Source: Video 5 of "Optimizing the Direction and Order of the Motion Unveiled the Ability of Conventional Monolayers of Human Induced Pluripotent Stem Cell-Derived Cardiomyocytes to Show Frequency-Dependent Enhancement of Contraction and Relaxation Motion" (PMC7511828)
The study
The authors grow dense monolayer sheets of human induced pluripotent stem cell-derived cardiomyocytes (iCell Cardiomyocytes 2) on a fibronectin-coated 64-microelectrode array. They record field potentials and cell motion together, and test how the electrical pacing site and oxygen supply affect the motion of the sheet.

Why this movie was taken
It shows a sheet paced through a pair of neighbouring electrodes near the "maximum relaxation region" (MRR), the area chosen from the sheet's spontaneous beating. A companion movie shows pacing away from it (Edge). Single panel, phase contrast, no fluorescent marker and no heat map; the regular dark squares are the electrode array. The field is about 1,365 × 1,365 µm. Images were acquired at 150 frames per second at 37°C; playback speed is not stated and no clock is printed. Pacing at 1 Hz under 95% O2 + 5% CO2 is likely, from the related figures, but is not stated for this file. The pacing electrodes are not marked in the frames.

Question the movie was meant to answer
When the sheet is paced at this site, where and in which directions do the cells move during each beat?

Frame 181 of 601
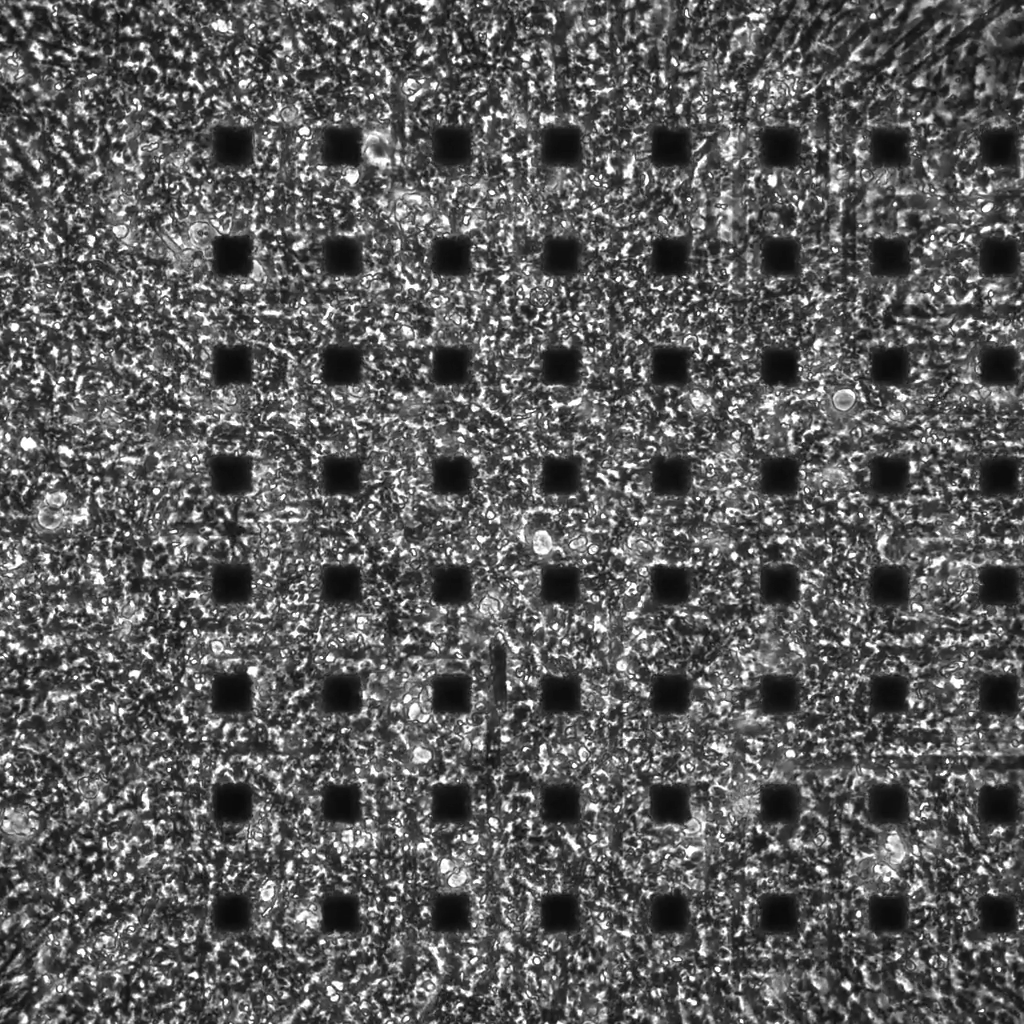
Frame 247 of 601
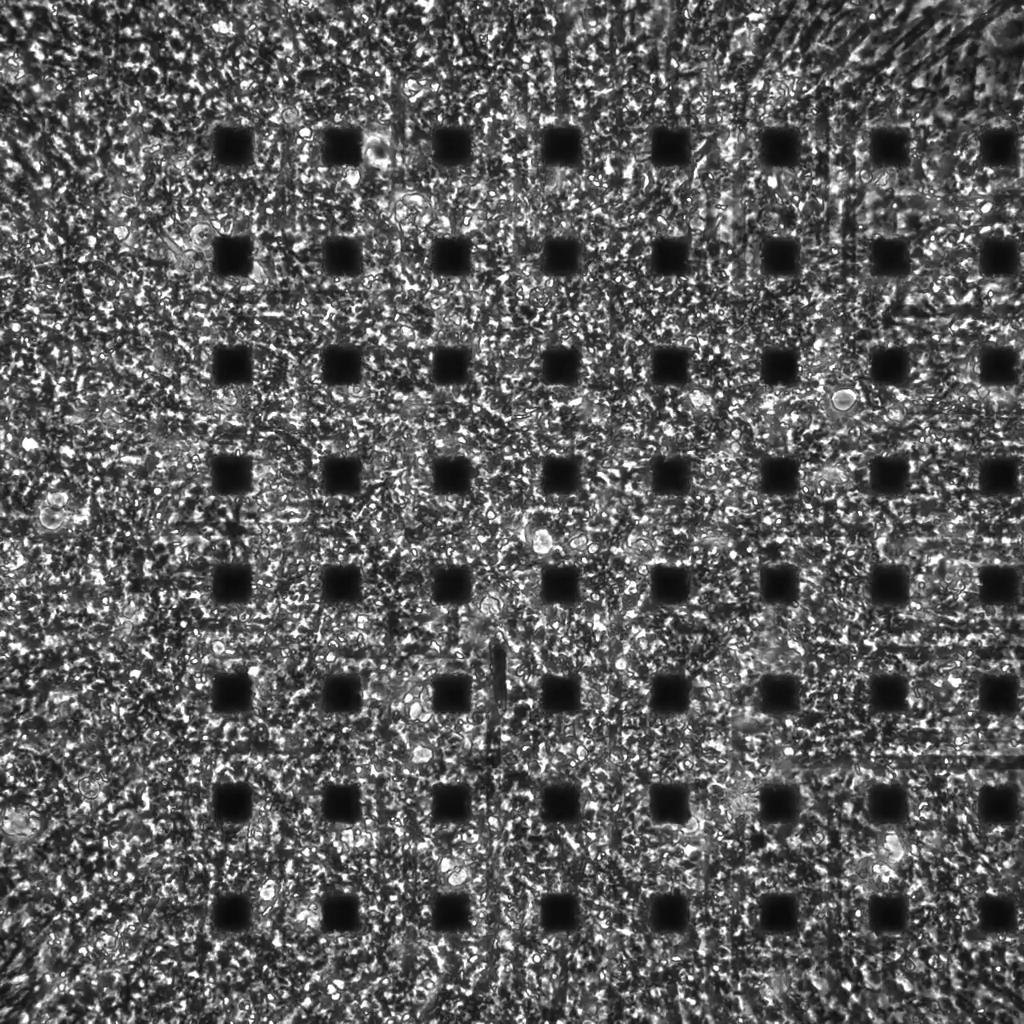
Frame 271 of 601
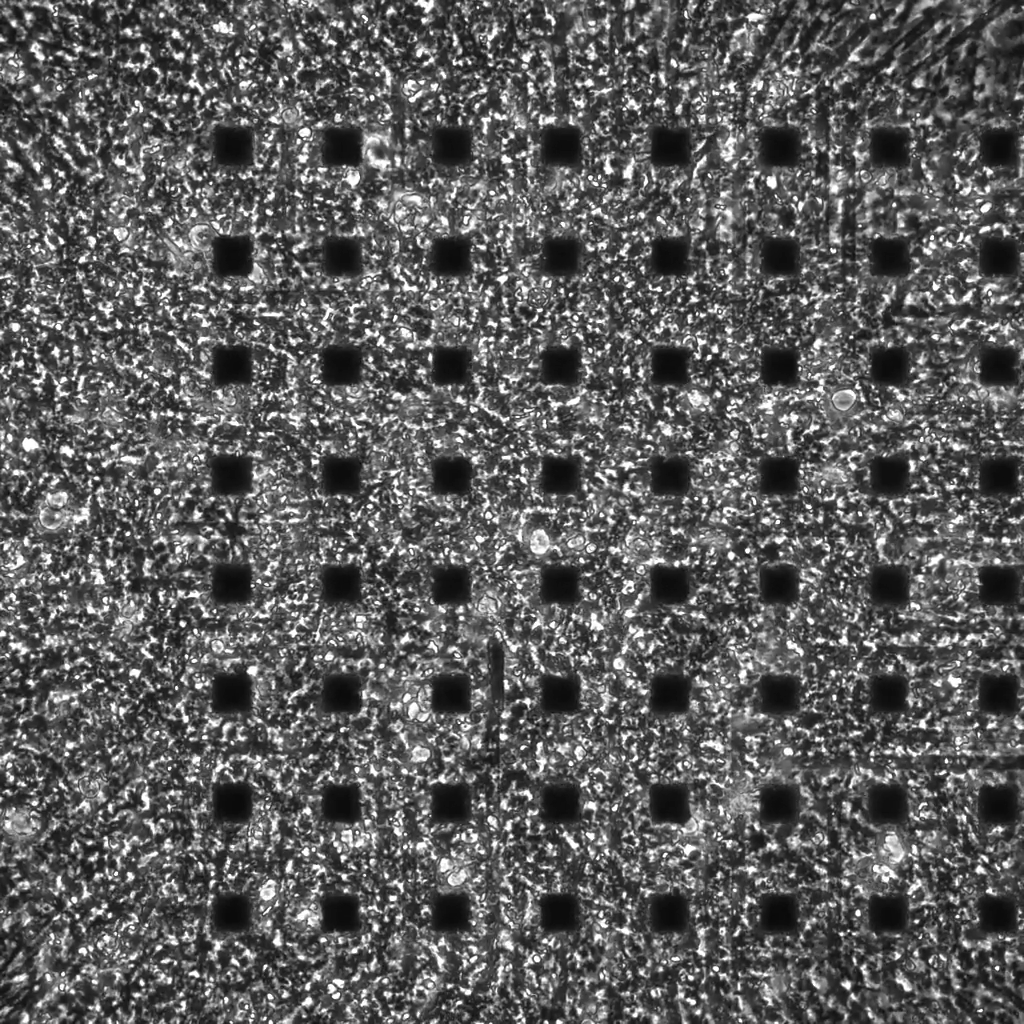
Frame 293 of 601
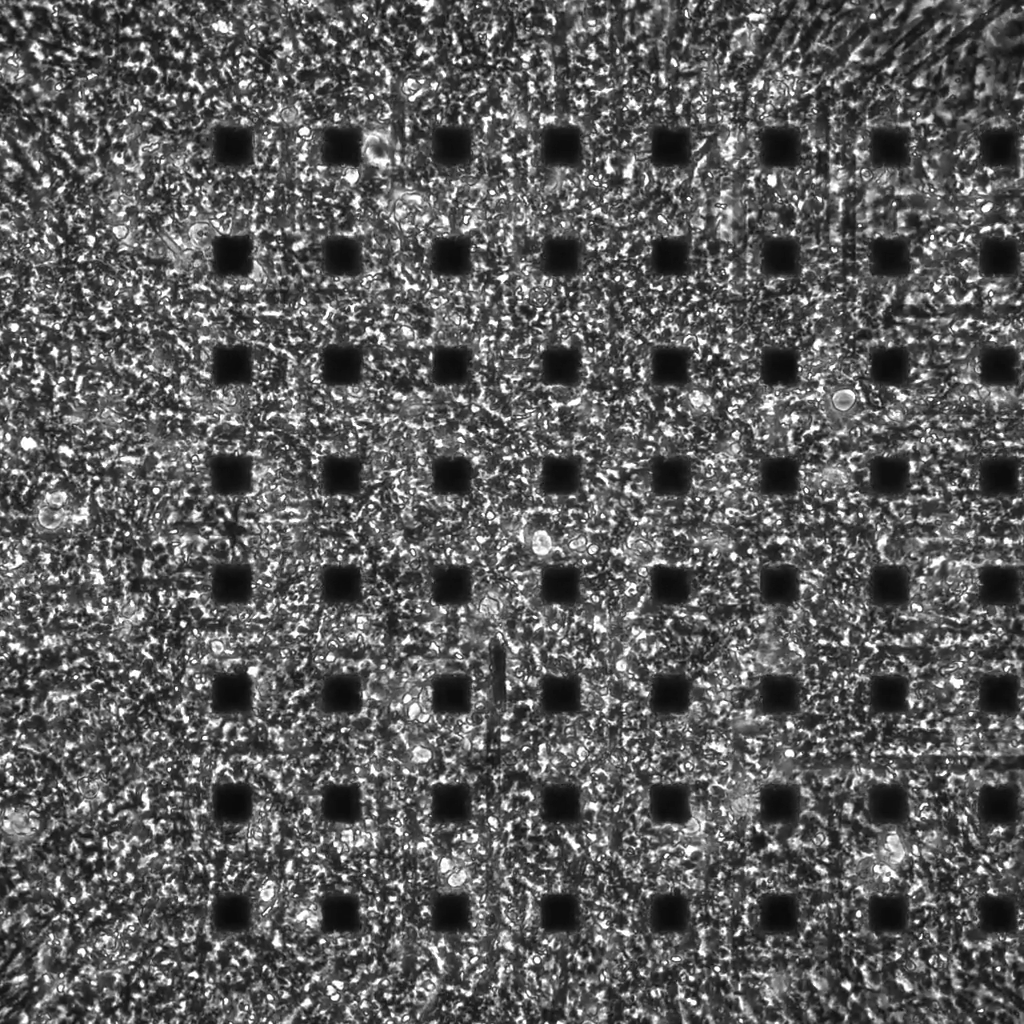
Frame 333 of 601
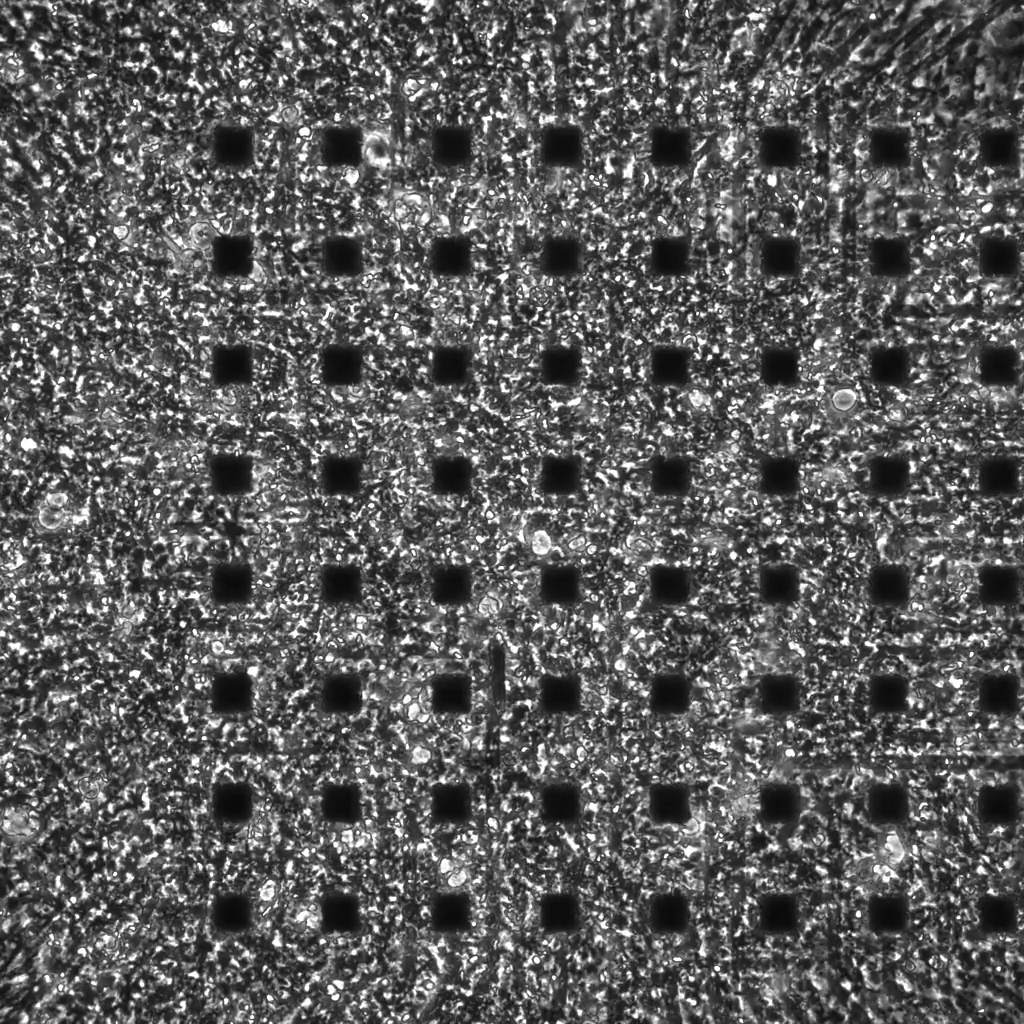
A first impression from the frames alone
The centre of pull moves across the sheet during a held contraction, so central cells reverse direction while total shortening is nearly constant. Measured displacement shows central cells first moving about 2 µm away from the array-free margin, then about 2.5-3 µm back toward it and past rest, while median displacement stays near 1.4-1.5 µm. Convergence passes from near the sixth column to near the second. This is an internal handover of load: cells that win early give back length while cells on the array-free side keep pulling. Multiphasic motion from unequal force between coupled cells is known in hiPSC-cardiomyocyte sheets, so the mechanism is probably not new. The ordered handover between two fixed sites several electrode pitches apart is less expected. A travelling activation delay alone fits poorly, because conduction across this field should take only some tens of milliseconds. Regional differences in force duration are my inference.

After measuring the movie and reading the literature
Paced heart cells contract first, then get stretched
In one flat sheet of human heart cells, the patch beside the pacing electrodes shortened first and gave that length back within about a fifth of a second while another part of the sheet went on shortening, so the cells in between reversed direction during one beat.

First, what could not be tested: cause. There are no calcium, traction or stimulus-amplitude data, one sheet only, and the movie is a resampled export read at 16.7 ms.

The reversal is real in 5 of 5 beats. Central cells move about 1.5-2 µm away from the array-free margin, then swing back past rest; the bright body goes from +1.47 to -2.32 µm. The reader missed a later rebound of +1.37 µm, and the quoted window outlasts the displacement plateau, which ends near frame 271.

Strain maps averaged over four beats support a handover. The sixth-column patch shortens 1.84 % by +8 frames, is almost at rest length by +24 and stretched at +36, while the left-centre patch peaks at +30; field-mean shortening is nearly steady from +12 to +30.

The explanation changes on comparison with the other movies of the sheet. Under Edge pacing the sixth-column patch has no early shortening, and a bottom-left patch shortens 1.01 % by +8 and is then stretched. Figures 2 and 3 place the pacing electrodes at these two places. So the early site follows pacing at 2 of 2 sites; it is not a fixed region. MRR and Edge fields start unrelated (cosine 0.02) and are nearly identical at +24 (0.99), but diverge again in relaxation (0.28 at +50). A lower-right patch shortens early and late in all three conditions, so fixed regional differences also contribute.

The likely mechanism, inferred, resembles early shortening with rebound stretch in dyssynchronous ventricles and the tug-of-war on rigid substrates. The reader set activation delay aside as too short; in an elastic model a small lead does give early shortening followed by stretch. But several results speak against lead alone: at the published 0.19 m/s the model needs 28-56 % unloaded shortening and peaks at 24-28 rather than 67-83 ms; the derivative test was weak (r = 0.35); and the effect is confined to 150-200 µm. Amplification or a direct stimulus effect stays open.

The paper states that contraction starts at the pacing site and that direction depends on it, but its speed maps and pooled histograms do not show order within contraction, and I found no description of the handover. Verdict: observation confirmed, explanation corrected in part, new case of a known kind in one sheet.

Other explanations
1. Fixed regional differences in force duration (first reader). Against as cause of the early site: the same patch behaves oppositely when pacing moves. For as a contributor: the mid-contraction pattern is shared by 3 of 3 conditions, and the lower-right patch (x 640-800, y 660-800) shortens early and again late in 3 of 3. Probability as main cause of the early site 0.1; as a contributor to the second site, likely but untested.

2. Activation lead with purely linear elasticity. For: site follows pacing; sequence reproduced. Against: amplitude, peak time, locality and the weak derivative test. The reader's rejection because the delay is short is not sufficient, since in the model the lobe outlasts the delay. Probability 0.2.

3. Direct stimulus effect (12-50 µA, about three times threshold). For: 150-200 µm locality. Against: nothing measured; no calcium or current series. Probability 0.2.

4. Artefact. Against: near-zero return each beat, 5 of 5 beats alike, opposite motion at different places, two tracking methods. Caveat: no valid static control, because windows on electrodes included moving cells. Probability below 0.03.

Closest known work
Nearest opened: PMC9299844 (find passages). hiPSC-CM monolayers on rigid surfaces show multiphasic motion despite uniform action potentials; its 1D model has strong cells shorten first and then be stretched by neighbours. Same: tug-of-war and re-lengthening within a beat on a rigid surface. Differs: attributed to cell-to-cell heterogeneity; no switch of pacing site in the passages seen.

PMC10716988 (find passages): early-activated ventricular wall shows early shortening then systolic rebound stretch. Same: sequence. Differs: whole ventricle with conduction delay, not a flat sheet crossed in a few ms.

PMC4512705 (search listing only, a check, not opened): simulated contraction heterogeneity from asynchronous activation.

PMC7511828 (source, opened): contraction starts at the pacing site.

Left as new: in one sheet, the early shortening and later stretch move with the pacing electrodes (2 of 2 sites) despite a lead of a few ms.

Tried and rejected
Time-derivative test of the lead (MRR-minus-Edge mode 1 against d/dt of Edge mode 1): r = 0.35, not support. First toy model had an unrealistic force onset and was replaced. Electrodes as static control failed. Heat-map movies show speed only. Search on series muscle segments returned nothing relevant. Per-beat strain was not computed. The earlier wording that the sheet sets the end of the beat was dropped: fields diverge again during relaxation.

